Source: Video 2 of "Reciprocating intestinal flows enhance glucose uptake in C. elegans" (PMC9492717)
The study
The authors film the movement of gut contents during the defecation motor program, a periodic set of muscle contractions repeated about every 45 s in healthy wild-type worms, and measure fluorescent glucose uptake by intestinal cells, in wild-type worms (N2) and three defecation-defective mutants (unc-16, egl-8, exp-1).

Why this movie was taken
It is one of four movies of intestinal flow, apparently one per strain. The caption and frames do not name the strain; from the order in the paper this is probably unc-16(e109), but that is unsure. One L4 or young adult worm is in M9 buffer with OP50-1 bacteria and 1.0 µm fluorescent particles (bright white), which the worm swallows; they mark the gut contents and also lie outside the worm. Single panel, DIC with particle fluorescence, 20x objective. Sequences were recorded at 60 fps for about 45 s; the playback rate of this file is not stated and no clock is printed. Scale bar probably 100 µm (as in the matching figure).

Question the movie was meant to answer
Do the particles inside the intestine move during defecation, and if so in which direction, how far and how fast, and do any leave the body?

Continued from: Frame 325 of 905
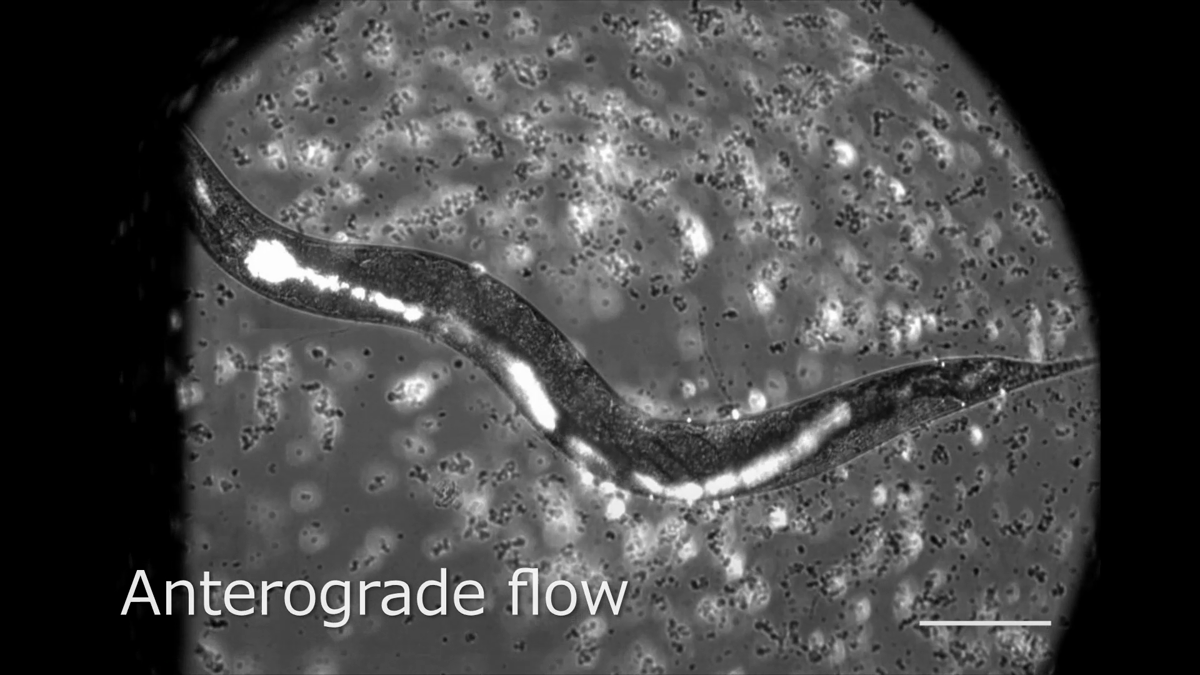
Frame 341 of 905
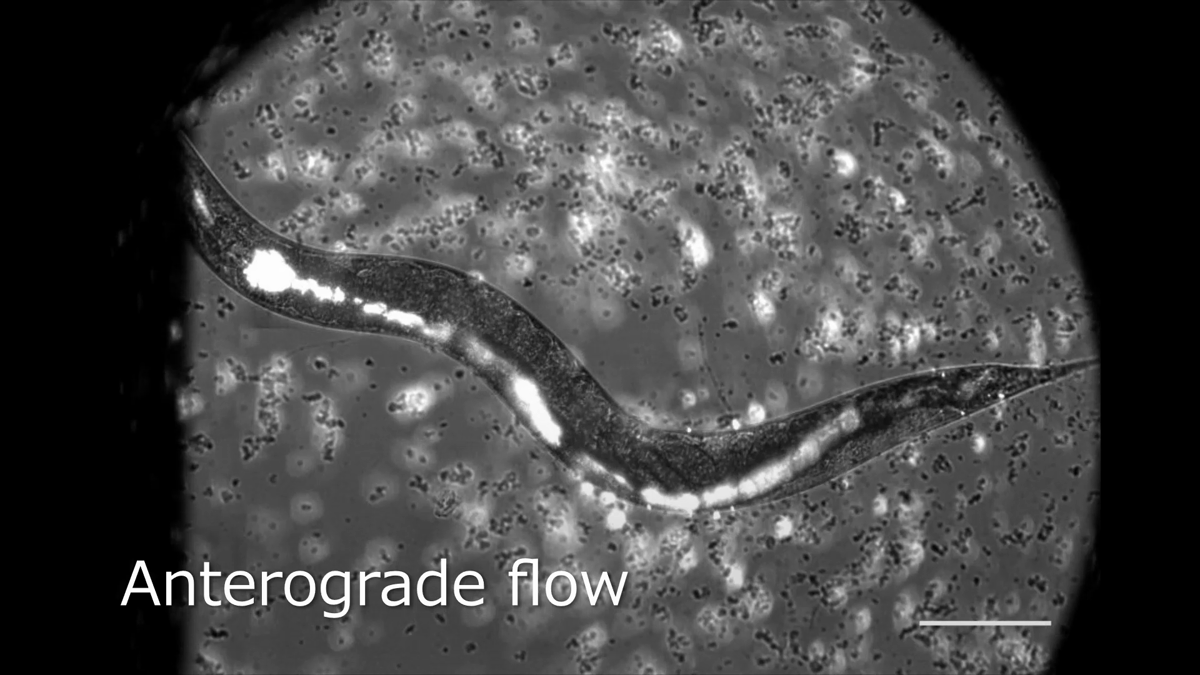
The intestine now shows clear tailward flow in its anterior half, so the reversal is no longer confined to the rear gut. The body and outside particles drift sideways together by about 7 µm. Beyond that, the trailing end of the anterior string streams roughly 15-25 µm toward the tail, mostly in a brief mid-interval surge, with the diffuse material ahead of it moving the same way. The dense anterior bolus stays put, so the string stretches and a particle-poor break opens within it, while its loose tail nearly reaches that material.

The midbody lump and the rear end of the rear string both slip tailward by only about 7-9 µm. Loose particles again outrun packed ones, which fits fluid moving through an open lumen. Relaxing posterior body-wall muscle could let fluid return, or the anterior gut could be gently squeezed, but I see no distinct anterior contraction or shortening. Nothing visibly leaves the anus, so this is backflow within the gut rather than expulsion.

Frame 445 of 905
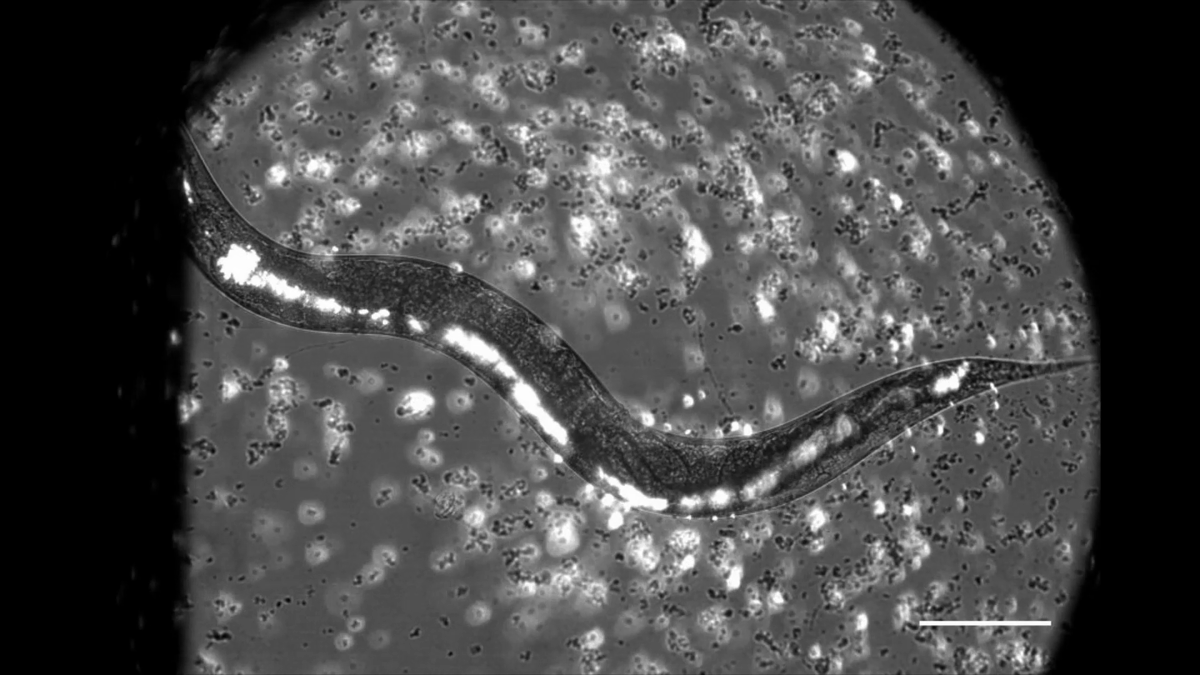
The intestine keeps carrying contents tailward over long distances, and particles now collect in the hindmost gut, which the earlier headward flow had nearly cleared. The rear of the string sheds packets of particles: one travels roughly 90-100 µm along the nearly empty lumen and lodges just ahead of the presumed anus, and a second follows it. Together with faint spots already there they build a compact cluster. Sharper focus at the end exaggerates its brightness, but it was already building before that.

Relative to the oocytes, the interior of the rear string and the beads of the anterior string move about 40 µm tailward, while the dense midbody lump slips only about 25 µm. Diffuse material condenses into a bright stretch at the lump's front, so loose particles again outrun packed ones. The worm itself slides headward by roughly 15-20 µm past nearly stationary outside particles, carrying the anterior bolus with it, so that shift isn't retrograde flow.

The tail bends and draws in, then re-extends, so bending or a posterior contraction followed by relaxation could move this fluid. I see no clear anterior contraction. Nothing visibly leaves the anus: particles beside it were already there, so material reaches the exit but is retained.

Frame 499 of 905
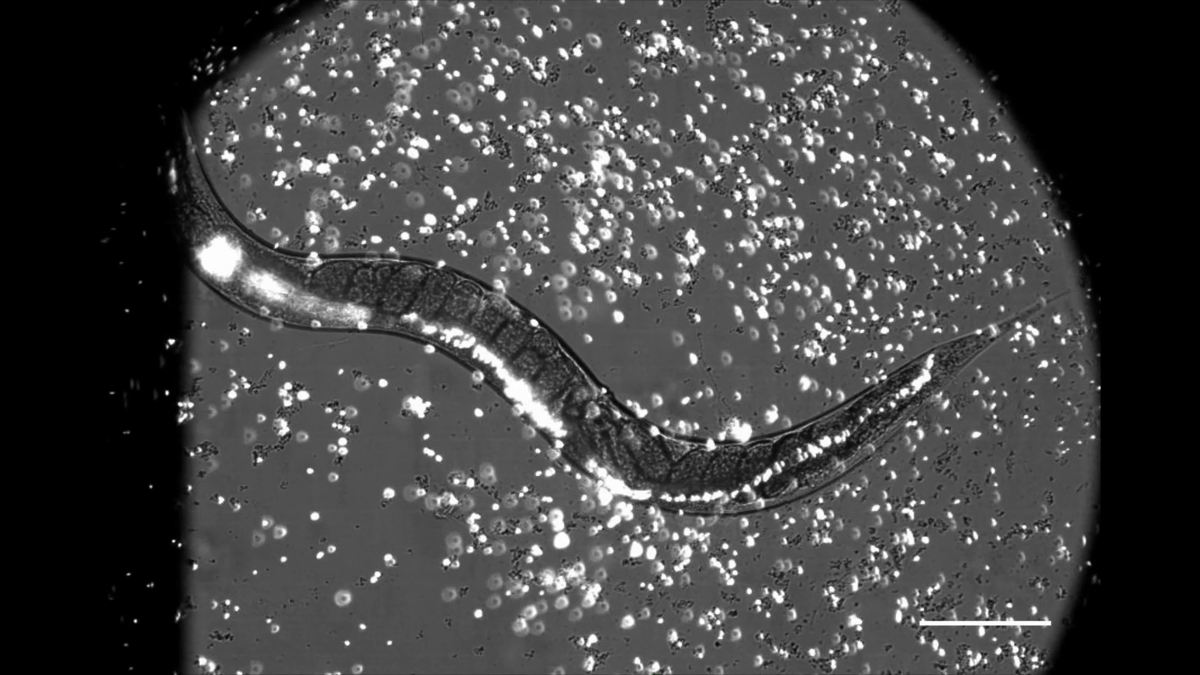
The intestine's tailward flow fades to a trickle, and its contents are then mostly carried along by the moving worm. The head end slides forward by roughly 15 µm past nearly stationary outside particles, taking the anterior bolus along. Relative to the oocytes, the midbody lump slips tailward by less than 10 µm early in the interval and then holds its place. The wide glow behind the anterior bolus is mainly refocusing, not newly arrived fluid.

The hindmost gut is the exception: single particles leave the rear string and run another 30-45 µm tailward, so the emptier stretch between the string and the hindmost cluster fills with beads, and the cluster lengthens into a row. The separate patches in the rear string resolve into a nearly continuous row of beads as focus sharpens. The tail swings by about 50 µm, which may help move fluid in the rear lumen.

Nothing visibly exits the anus, so the arriving particles are stored just ahead of it. I see no distinct anterior contraction, so the reversal probably ended passively as pressure evened out. The stacked oocytes, now clearly bounded, support a young adult whose gonad crowds the gut.

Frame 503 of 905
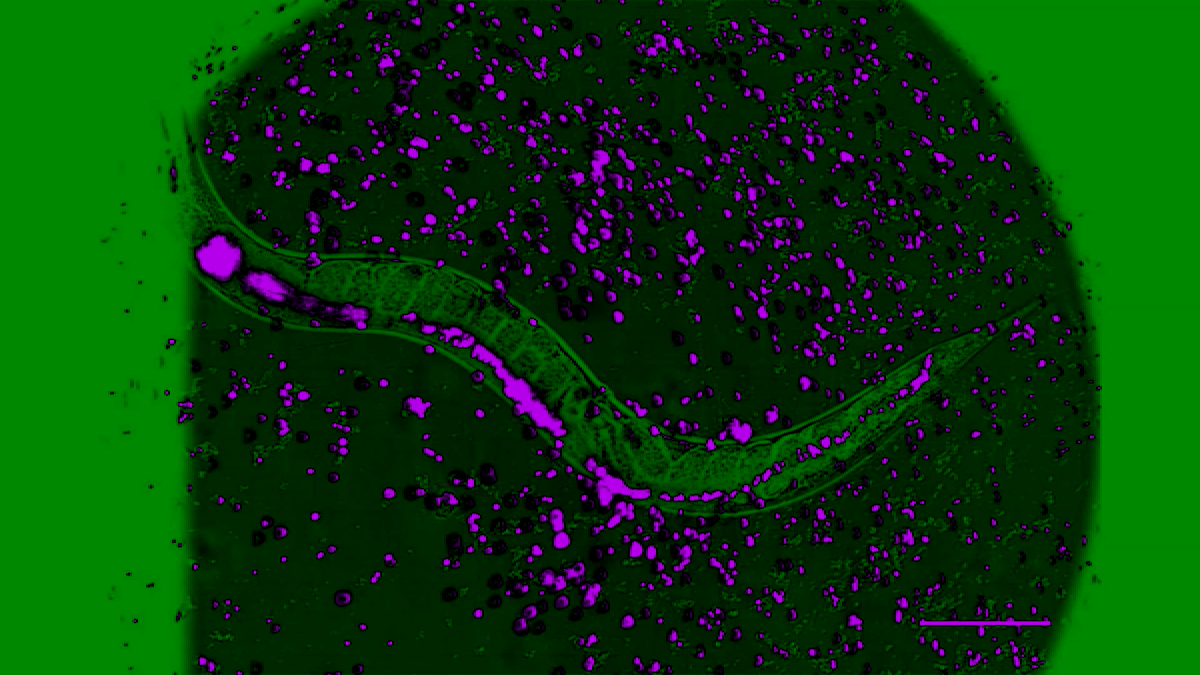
The intestine holds its contents in place over these few frames, so the stall that ended the tailward flow continues. The anterior bolus, the string behind it, the midbody lump, the rear row of beads and the hindmost cluster all keep their positions relative to the oocytes and body wall. The particles outside the worm are equally still, so no hidden whole-body drift is masking transport. I see no new shortening or bending, and nothing leaves the anus.

The abrupt change in appearance is a remapping of image intensity across the whole field, including areas with no worm, and not a fluorescence response by the gut. The glow behind the anterior bolus seems to shrink to a core only because intermediate brightness is now shown as dark, so it should not be read as clearance or uptake. With so short an interval, the stillness fits low driving pressure between body movements, but cannot show that the defecation cycle has stopped.

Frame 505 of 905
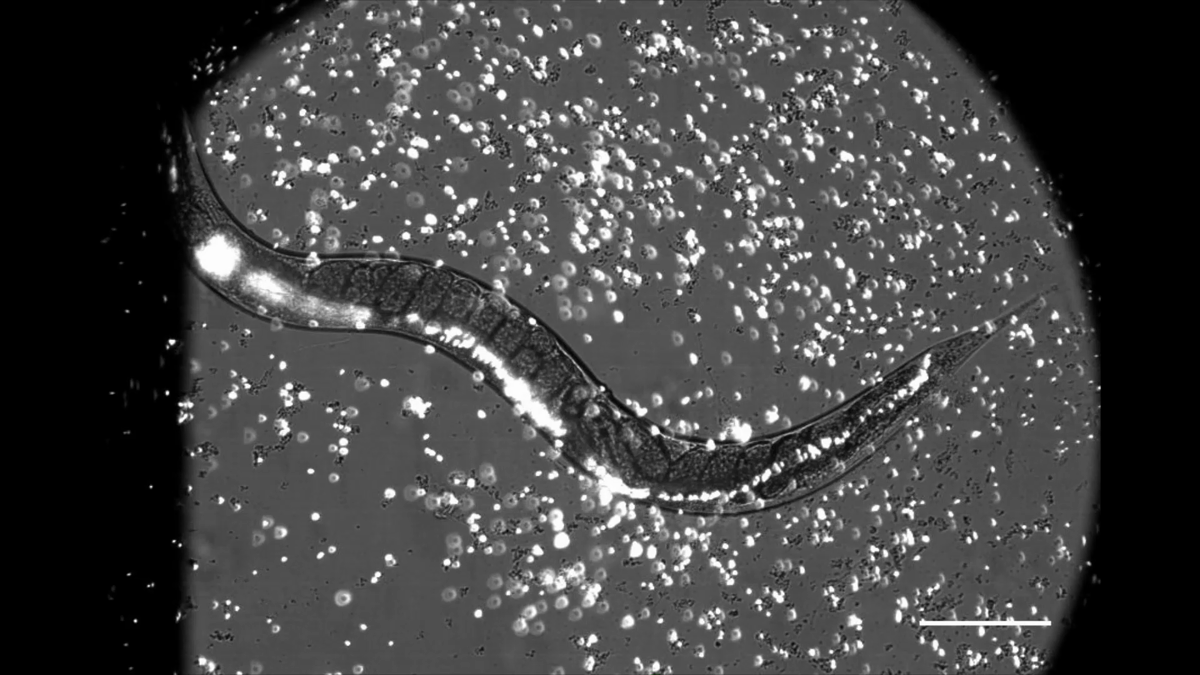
The intestine still holds its contents in place, so the pause between flows simply continues. The anterior bolus, the midbody lump, the rear row of beads and the hindmost cluster keep their positions against the oocytes and body wall, and the particles outside the worm are equally still. Nothing leaves the anus.

With the normal intensity display back, the diffuse glow behind the anterior bolus returns at its former extent, which confirms that its apparent shrinkage was a display fault and that nothing was cleared or absorbed. Stillness over so few frames fits low pressure in the lumen with the body-wall muscle quiet, but it is too brief to say anything about the defecation rhythm.

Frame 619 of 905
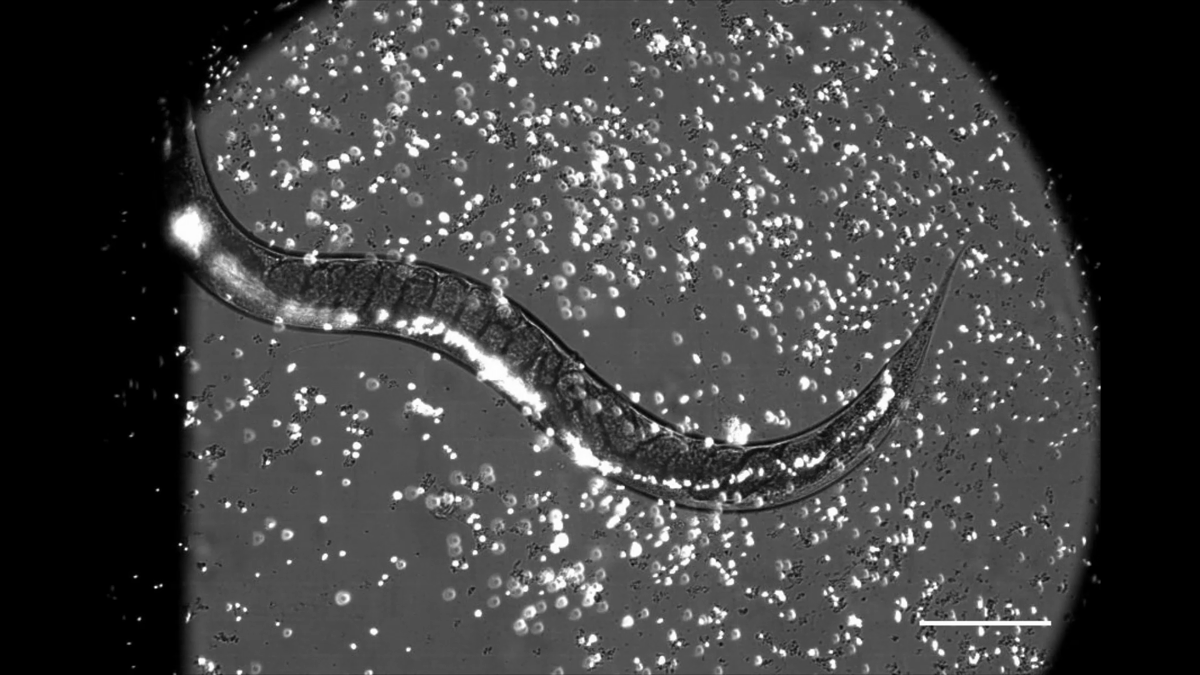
The worm is crawling forward, and that motion rather than peristalsis or expulsion accounts for most of the displacement. Its midbody follows nearly the same curved path while the oocytes and anterior bolus advance about 30 µm past stationary outside particles, at a steady pace. The hindbody is drawn forward and the tail curls progressively. Body-wall muscle bending the animal explains this well; a posterior contraction would probably show as a brief, local shortening, which I don't see.

Within the gut, the contents ride with the body. The midbody lump and the front of the rear string keep their places beside the same oocytes to within about 5 µm, and the gap between them stays the same width. Only late do a few loose beads in the rear string drift about 15 µm tailward. The diffuse material behind the anterior bolus becomes patchier and its end lies about 10 µm nearer the tail, which could be a small spread or a focus change. Bending pressure on an open lumen could produce these shifts.

The hindmost particles travel with the curling tail, and nothing visibly leaves the anus, so the gut still retains its load.

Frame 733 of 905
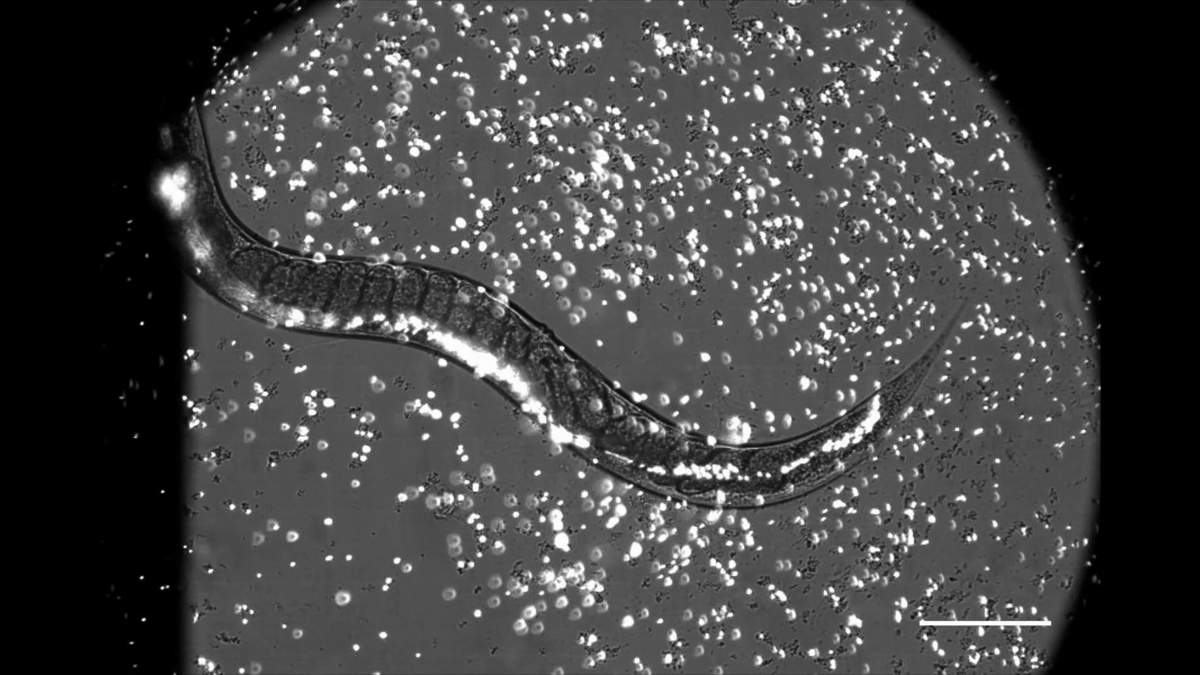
The intestine starts a second tailward flow, slow at first and clearly faster toward the end, while the body keeps crawling forward. The oocytes and anterior bolus advance steadily by roughly 25-30 µm past stationary outside particles. Relative to the oocytes, loose beads in the rear gut run 50-70 µm toward the tail, beads ahead of the midbody lump move about 20-40 µm the same way, and the dense lump slips only about 20 µm.

The front of the rear string therefore pulls away, a particle-poor stretch opens behind the lump, and fresh particles stream off the lump's side across it. The moving beads gather into two denser rows, one in the posterior gut and one just ahead of the presumed anus, where the hindmost cluster grows as they arrive. Loose particles again travel farther than packed ones, as flow through an open lumen would predict.

The tail uncurls by about 40 µm, and straightening may reshape the rear lumen and draw fluid into it; I see no discrete anterior contraction. The glow behind the anterior bolus thins and breaks up, perhaps through tailward spread, but that region is also leaving the illuminated field. The hindmost particles stay at nearly the same distance from the tail tip, and nothing visibly exits, so the gut still retains and packs its load against the closed exit.

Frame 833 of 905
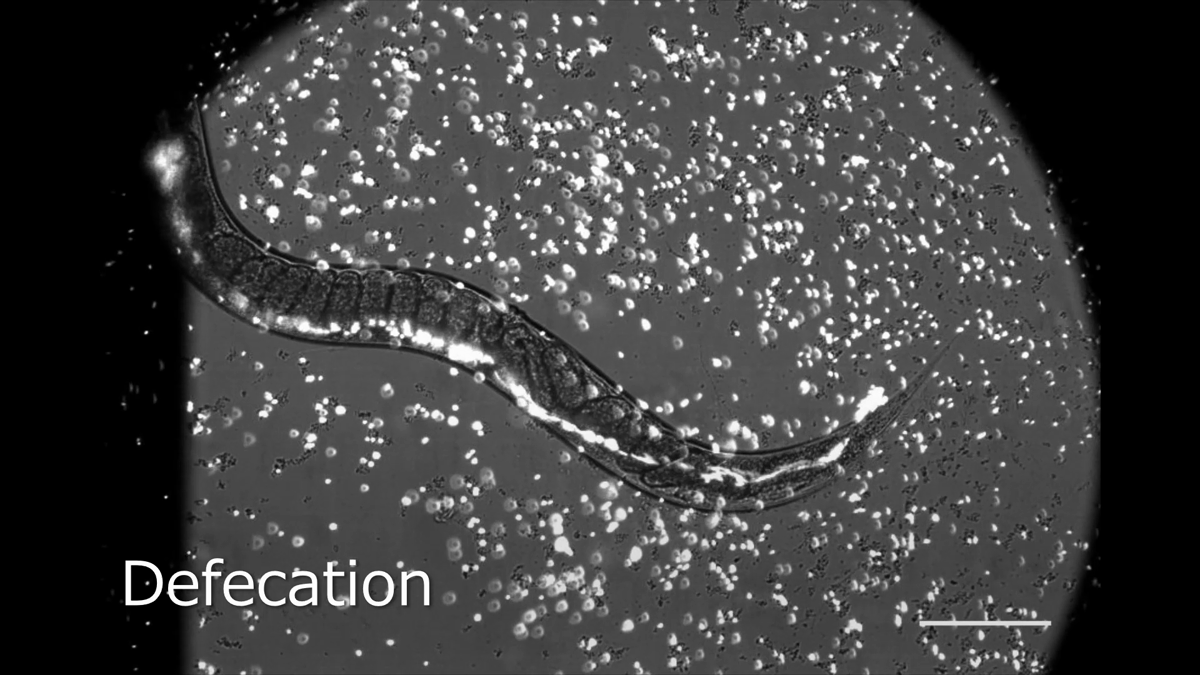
The gut now voids: this is the first visible expulsion, and it follows a sequence resembling a defecation motor program. First the flow reverses: the rear string creeps headward by about 35-40 µm relative to the oocytes and the midbody lump by about 10 µm, gradually over most of the interval. The hindmost cluster stays near the anus, so the gut between it and the string clears. Posterior body-wall muscle squeezing a lumen still closed at the anus could do this, but the body behind the oocytes shortens by only a few micrometres. Then, within a few frames, the hindmost cluster stretches into a narrow stream ending in a clump outside the body at the anus, and the hindmost gut empties abruptly.

The remaining contents run tailward at once: the dense rear string advances about 40-60 µm, and its leading particles cover about 130 µm, refilling the emptied region as a thin thread. The midbody lump falls back and leaves beads in front. Enteric muscle probably opens the anus and raises pressure, with GABA from AVL and DVB the known trigger in wild type; posterior relaxation could aid the backflow. I can't resolve a distinct anterior contraction.

The expelled clump stays beside the anus, and most particles, including the anterior bolus, remain inside. Expulsion in this *unc-16* worm is therefore possible but partial.

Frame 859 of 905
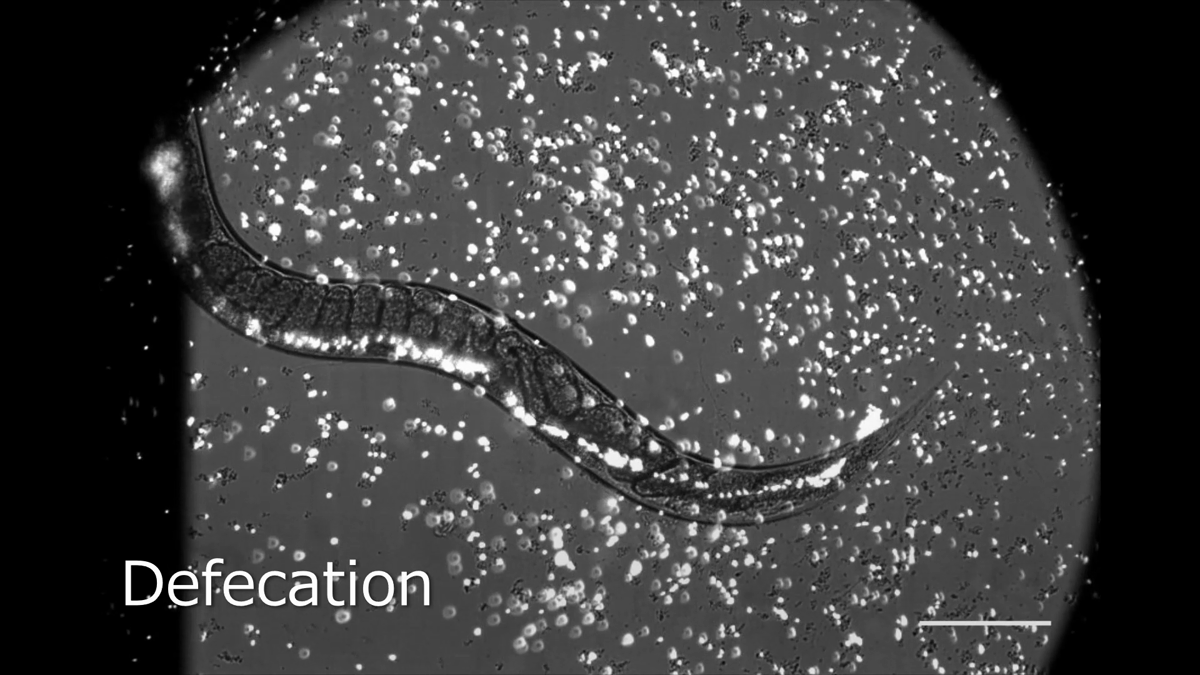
The intestine settles after its expulsion: nothing more visibly leaves, and the tailward flow that refilled the hindmost gut fades. Beads behind the midbody lump still run about 25-45 µm tailward. The hindmost gut, just refilled as a thin thread, now holds a denser patch immediately ahead of the anus, joined to the rear string by a row of fine beads. The flow delivered these particles to an exit that has probably closed again, as happens in wild type once the enteric muscles relax.

The midbody lump keeps nearly the same place along the body, while the material trailing it thins into a particle-poor gap and the rear string separates into clumps, as expected if loose particles drain tailward faster than packed ones.

The worm and the outside particles slide sideways together by roughly 10 µm, so that shift is the field moving rather than behaviour. The expelled clump moves about 6 µm more than its surroundings, along with the tail, so it probably clings to the cuticle or is carried in the adjacent fluid. I see no renewed posterior shortening, consistent with a finished motor program.

